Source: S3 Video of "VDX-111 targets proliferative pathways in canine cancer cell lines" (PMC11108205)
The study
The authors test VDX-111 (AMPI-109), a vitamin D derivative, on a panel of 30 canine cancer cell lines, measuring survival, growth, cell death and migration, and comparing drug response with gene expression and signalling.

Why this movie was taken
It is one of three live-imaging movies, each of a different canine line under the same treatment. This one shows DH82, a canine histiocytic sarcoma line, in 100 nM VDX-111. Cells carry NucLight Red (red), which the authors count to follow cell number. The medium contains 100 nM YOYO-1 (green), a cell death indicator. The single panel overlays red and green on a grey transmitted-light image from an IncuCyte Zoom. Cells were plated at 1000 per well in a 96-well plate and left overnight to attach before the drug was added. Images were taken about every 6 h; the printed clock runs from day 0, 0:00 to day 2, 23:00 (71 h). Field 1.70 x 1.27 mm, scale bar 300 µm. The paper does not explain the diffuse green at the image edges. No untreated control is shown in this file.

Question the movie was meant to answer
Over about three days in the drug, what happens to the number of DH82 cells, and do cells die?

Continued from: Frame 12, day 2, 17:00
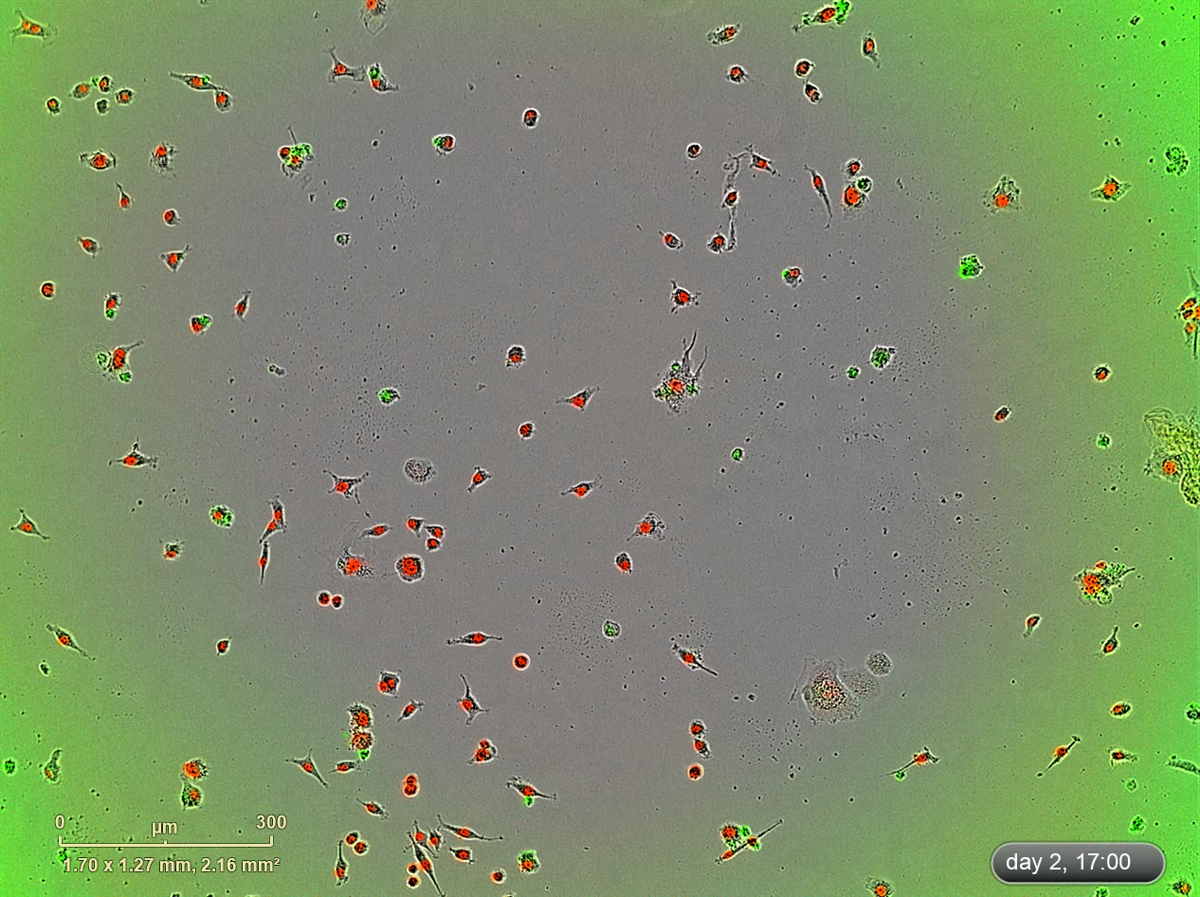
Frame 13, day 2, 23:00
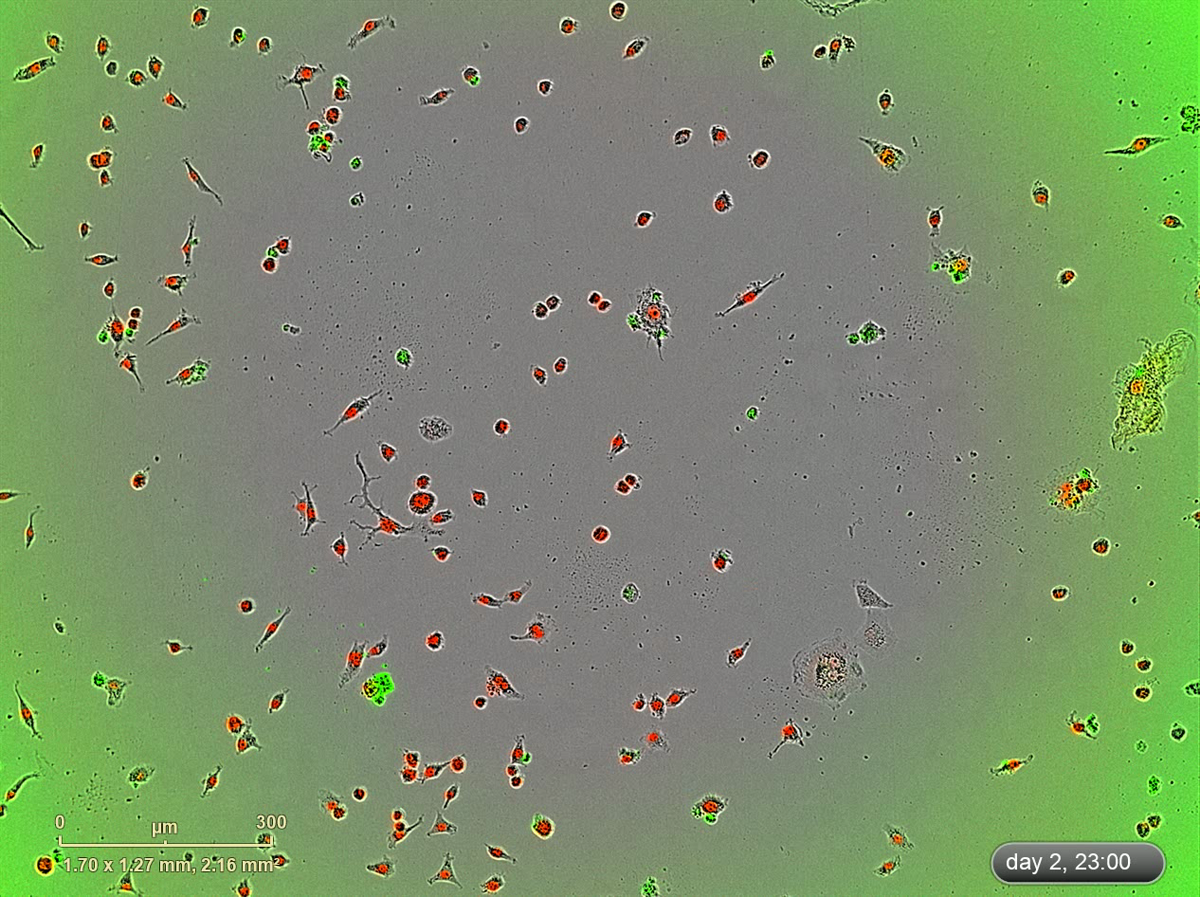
DH82 growth has escaped the early losses under 100 nM VDX-111: NucLight-positive cells reach roughly 140, over twice the starting count, while YOYO-1-positive bodies stay near 25-30. Division probably drives most of this. Two spindle cells lie end to end where one lay below the centre, and many small rounded cells sit in pairs. The field has shifted by about 60 µm, but the rise is just as large in the area common to all frames. The drug may still slow growth, which only a control could show.

Death persists. Where two large stacked cells lay at lower left, a strongly YOYO-1-positive cluster now retains some NucLight, so at least one membrane probably failed recently. A neighbouring cell could instead be overlapping or engulfing the corpse. Nearly two thirds of YOYO-1-positive bodies now touch living cells.

At lower right, the reflattened cell remains broadly spread with scattered NucLight. Of its two companions, one has become angular with no NucLight and the other has spread a thin lamella with a trace; neither gained YOYO-1. This favours living products of an abnormal division. A multinucleate-looking cell left of centre, probably the earlier one with diffuse NucLight, extends branched processes over 100 µm.

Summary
DH82 cells adhere, spread, crawl and handle corpses much as macrophages do. The size of their population depends on division, death and movement across the field edge. NucLight reports labelled nuclei, and YOYO-1 reports DNA exposed by a failed membrane.

The population first shrank. NucLight-positive cells fell from about 60 at 0 h to about 40 at 11 h, while YOYO-1-positive bodies rose from about ten to 25–30 at 5 h and about 35 at 11 h. Dying cells were mostly round, but at least three cells lost during the first day had been spread and rounded up first. Some swelled to about 40 µm as they took dye. Loss and replacement then roughly balanced until 23 h.

After that the survivors expanded, to about 55 cells at 35 h, 85 at 53 h and 140 at 71 h, an apparent doubling time near 27 h that includes deaths and immigration. Round cells giving way to close pairs make division the probable main source. Cells kept dying at a low rate. Visible corpses stayed near 30, but old ones faded and many ended up on living cells: about a fifth touched one at 11 h and nearly two thirds at 71 h, several times more than chance placement predicts. Survivors spread and crawled hundreds of micrometres throughout.

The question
In 100 nM VDX-111, DH82 number in this field dips and then rises to over twice its starting value. Cells do die, mostly in the first 11 h and fastest in the first 5 h, with sporadic deaths later. The frames at 0, 5 and 11 h show the loss, and those at 35, 53 and 71 h show the recovery.

The movie answers the descriptive question clearly for this field, although the counts are approximate and immigration inflates them. It answers the drug question only partly. Without an untreated control, early death could reflect the drug, plating stress or both, and slowed growth cannot be excluded. YOYO-1 does not identify the death pathway.

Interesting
1. Living cells gathered YOYO-1-positive corpses and carried them for many hours, over 200 µm in one case. Transport is well supported, but engulfment is only probable. Confocal sections with a pH-sensitive corpse dye and an actin inhibitor would separate uptake from surface sticking. Uptake would also bias death counts.

2. A large cell rounded at 59 h, then by 65 h had reflattened with dim, speckled NucLight beside two bodies with little or none, which later spread or changed shape without taking up YOYO-1. Failed or multipolar mitosis is plausible, with low to moderate confidence. Imaging every few minutes with histone and membrane reporters, with and without drug, would show whether VDX-111 disturbs division or giant tumour cells do this anyway.

3. Early death was a wave followed by net growth. Poor attachment cannot be the whole cause, since some spread cells rounded up and died. In the companion movie of CTAC cells in the same drug, most cells began spread, yet a similar wave of death came by 11 h before regrowth; Bliley cells showed no early dip. A sensitive subpopulation, handling stress or loss of drug activity could explain this. Vehicle controls, lineage tracking and re-dosing of survivors would distinguish these.

